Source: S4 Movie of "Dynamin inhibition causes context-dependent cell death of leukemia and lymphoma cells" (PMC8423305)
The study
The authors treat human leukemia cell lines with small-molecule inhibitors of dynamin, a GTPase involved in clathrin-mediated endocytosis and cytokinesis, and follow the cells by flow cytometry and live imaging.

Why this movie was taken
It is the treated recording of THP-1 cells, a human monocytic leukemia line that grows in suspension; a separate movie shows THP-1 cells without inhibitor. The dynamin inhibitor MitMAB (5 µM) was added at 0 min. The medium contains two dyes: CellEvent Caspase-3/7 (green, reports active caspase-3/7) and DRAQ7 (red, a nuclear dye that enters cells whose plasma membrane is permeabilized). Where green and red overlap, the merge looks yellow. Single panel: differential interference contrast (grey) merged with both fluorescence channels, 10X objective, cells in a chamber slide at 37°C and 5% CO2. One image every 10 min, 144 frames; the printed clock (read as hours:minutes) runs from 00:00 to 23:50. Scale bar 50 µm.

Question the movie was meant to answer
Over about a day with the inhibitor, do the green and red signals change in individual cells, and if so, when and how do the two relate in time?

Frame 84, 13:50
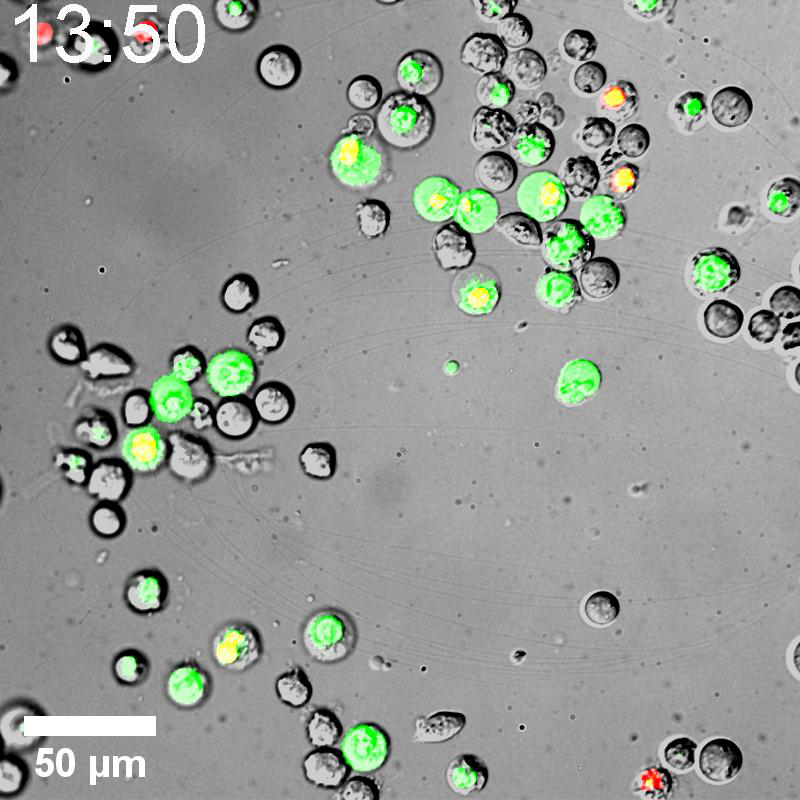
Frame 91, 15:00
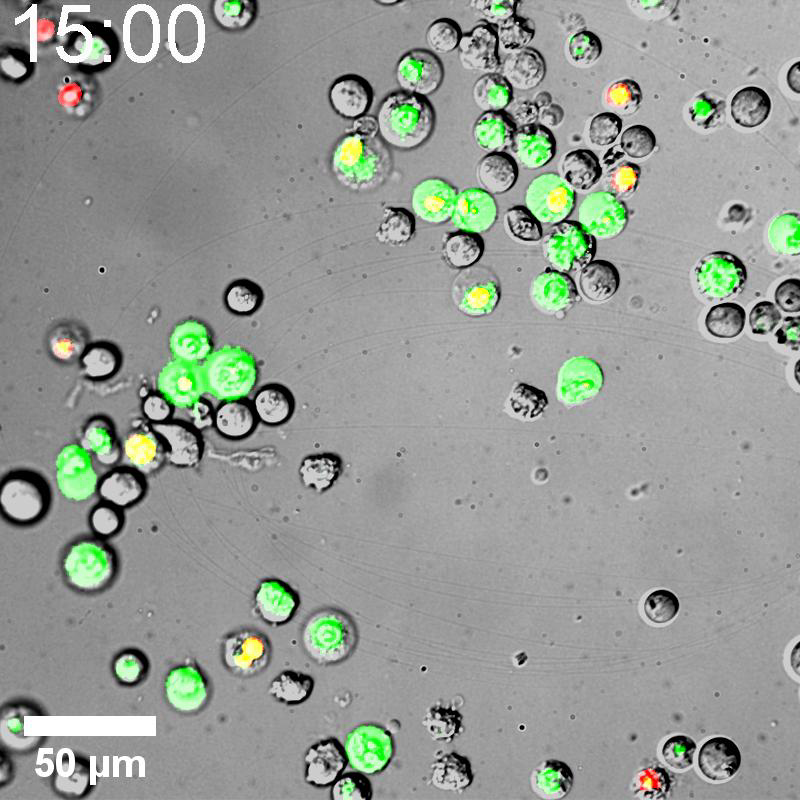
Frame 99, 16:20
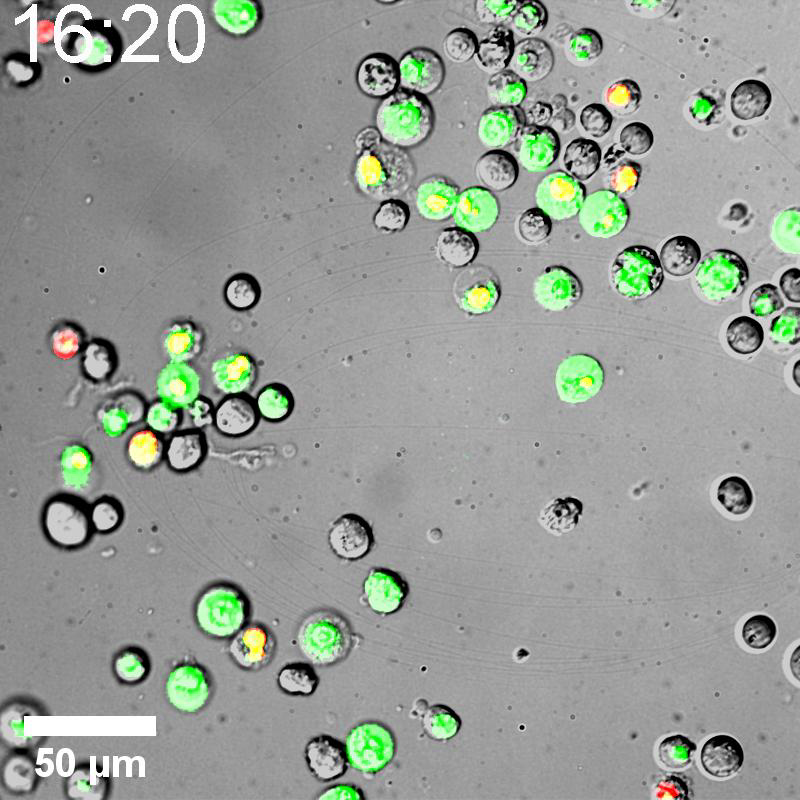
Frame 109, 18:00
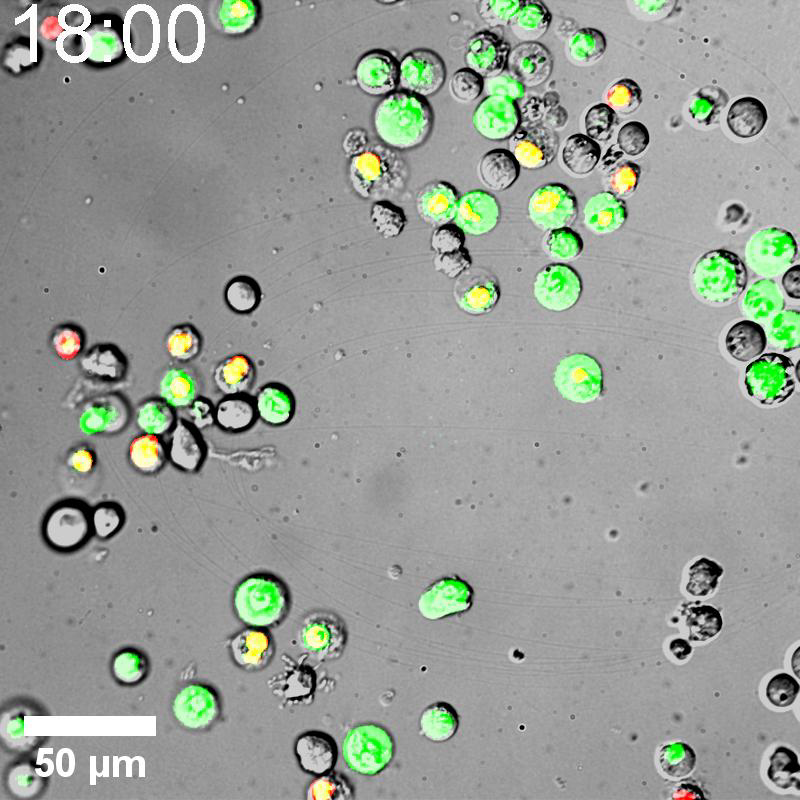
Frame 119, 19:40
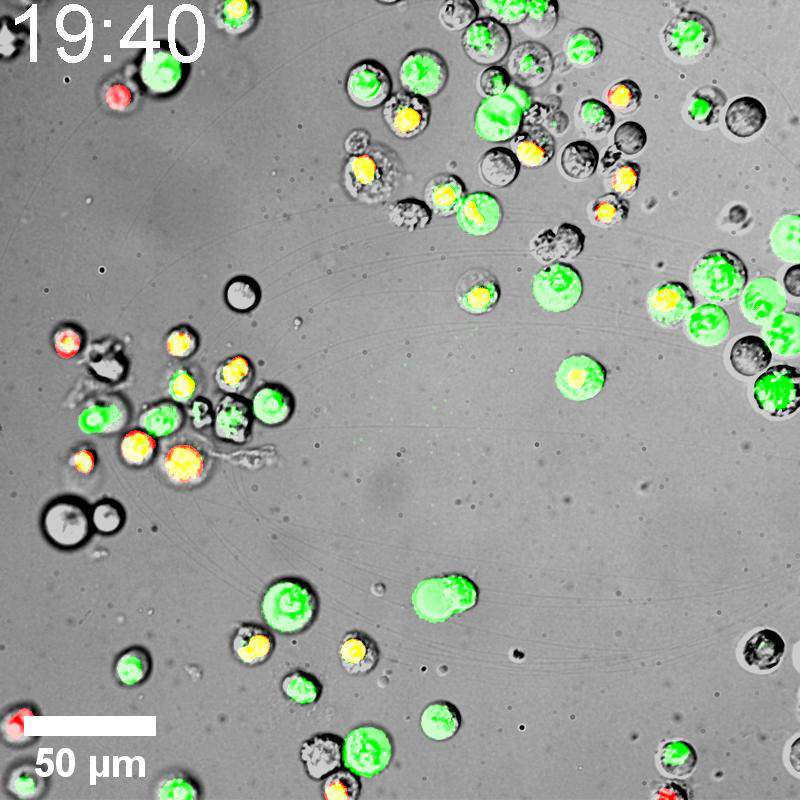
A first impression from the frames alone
A fast death route begins with whole-cell CellEvent and skips the compact-core stage. Both cells are unlabelled in one image, filled with CellEvent in the next, swollen and paling soon after, and DRAQ7-positive about 20 minutes after CellEvent. Slow cells instead begin with specks or a core that lasts hours. At the fast end the order even shifts: one pales before DRAQ7 is detectable. This may be a distinct mode, with rapid nuclear and plasma-membrane failure close to caspase activation, as in caspase-driven pyroptosis-like lysis or direct MitMAB membrane damage. It could also be the fast tail of one distribution, with the core stage missed between images.

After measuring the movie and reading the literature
Two leukemia cells die without the slow stage
In one movie of drug-treated leukemia cells, 2 of the 27 dying cells that could be followed went from no caspase signal to a leaking membrane in about 20 minutes, while the other 25 took at least 100 minutes.

What is untested comes first: this movie has one image per 10 minutes and no caspase or gasdermin block, so it cannot show that fast deaths form a separate route. It can show that they occurred, in 2 of 27 traced cells.

Most THP-1 cells given MitMAB die slowly. Typically a CellEvent speck of about 80 pixels becomes a core, later the swollen cell fills, and then DRAQ7 enters the nucleus. Cell A has no green up to frame 87, is mostly green at 88, swollen at 89, and paling with the first DRAQ7 at 90. Cell B, a spindle that had rounded up three images earlier, is essentially blank at 112, filled at 113, a pale ghost at 114 and DRAQ7-positive at 115. Both were in place beforehand, so they did not drift in.

Of 36 lasting DRAQ7 tracks, 9 could not be traced. Of the remaining 27, two took 20 minutes and 25 took 100-950 (four of these lower bounds); none fell at 30-90. Clean slow onsets start at 24-150 pixels, A and B at 756 and about 1300. A single log-normal gives two such cells with probability 0.02, a gamma 0.08; both were chosen after the fact. Two cells do not establish a second population.

Several measurements count against a distinct mode. The end stage is shared: fill to DRAQ7 takes 10-550 minutes in slow cells, and 30 or less in 2 of 23. A slow cell also pales before DRAQ7, and DRAQ7 builds up over 30-50 minutes, so the claimed shift of order is not special. Only B has an unusually large, round DRAQ7 nucleus; A is ordinary.

Direct membrane damage is less likely, since CellEvent comes first and onset is 14.5 and 18.7 hours after addition, but one cell turned red without visible green and Z-VAD rescues viability only partly. Display clipping may hide faint early green.

The other movies do not settle it: no fast death was resolved in 0 of 3, but intervals could not be traced there. The paper's Fig 5 and text give only the order caspase then DRAQ7 and call it classical apoptosis. The nearest paper opened, PMC6288192, already sets fast caspase-driven lysis against slow secondary necrosis, and finds GSDME dispensable for permeabilisation in THP-1. What remains new is two timed cells. Imaging every minute, with a caspase inhibitor and gasdermin or NINJ1 knockouts, would decide.

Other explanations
(1) Fast tail of one distribution, about 50%. For: n=2, fill-to-red times overlap, gamma not rejected (P=0.08), A's nucleus ordinary. Against: 0 of 27 at 30-90 min, log-normal P=0.02 (post hoc).
(2) Distinct caspase-driven lytic route, about 20%. For: cell-wide onset, B's nucleus, no evident blebbing. Against: shared terminal stage, A ordinary in nuclear size, GSDME loss had no effect on permeabilisation in THP-1. Test needed and not available: knockouts.
(3) Direct MitMAB membrane damage, about 15%. For: cationic amphiphile; one cell (#1) turns red with no visible green, partly under the clock; Z-VAD rescues THP-1 only partly (Fig 4). Against: CellEvent precedes DRAQ7 in both; onset 14.5 and 18.7 h after addition.
(4) Non-specific CellEvent brightening in a failing cell, about 10%. Not excluded without an inhibitor movie.
(5) Artefact, about 5%. Most other sudden green objects drifted in, but A and B were in place and unlabelled. The merge clips low signal to exact zero, so faint early green may be hidden; A lies in the dark-rimmed left zone.

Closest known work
Nearest, opened: PMC6288192. It reviews rapid permeabilisation after caspase-3 in GSDME-high cells versus apoptosis then secondary necrosis in GSDME-low cells, and shows GSDME expressed and cleaved in apoptotic THP-1 but dispensable for permeabilisation. Same: cell line and the fast/slow concept. Differs: other stimulus, no per-cell CellEvent-to-DRAQ7 interval. What is left as new is small: two timed cells, under MitMAB, beside 25 slow ones.
Opened: PMC3142233, MiTMAB apoptosis with blebbing in HeLa after cytokinesis failure; no fast lytic class in the passages read. PMC9943860, GSDMD-expressing THP-1 macrophages PI-positive by 30 min of nigericin; similar speed, other trigger. PMC12697764 (one passage; title and abstract), GSDME-independent secondary necrosis after caspase activation.
Abstracts only: PMC7181755, PMC7595122, PMC6389936, caspase-3/GSDME swelling lysis in tumour cells.
Source: PMC8423305.

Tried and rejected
Search for sudden large green onsets in all four movies: strips inspected from S4, S3 and S2 showed, apart from A and B, moving already-green cells or no resolvable onset; S1 gave no green-first candidate (only a subset was shown). Automatic lags of 0-20 min for nine tracks (#0-7, #10) rejected on the strips as drift-ins, jumps, already-green cells or, for #1, a cell under the clock with no visible green. Large red cells in S2 (f99) and S3 (f123) entered already red.
Results against the reading: gamma fit P=0.08; A's nucleus inside the slow range; fill-to-red of 10-30 min also in 2 of 23 slow cells; paling before red also in slow cell #27; one red cell without visible green; no repeat elsewhere. Literature searches for per-cell caspase-to-permeabilisation intervals found no direct match.

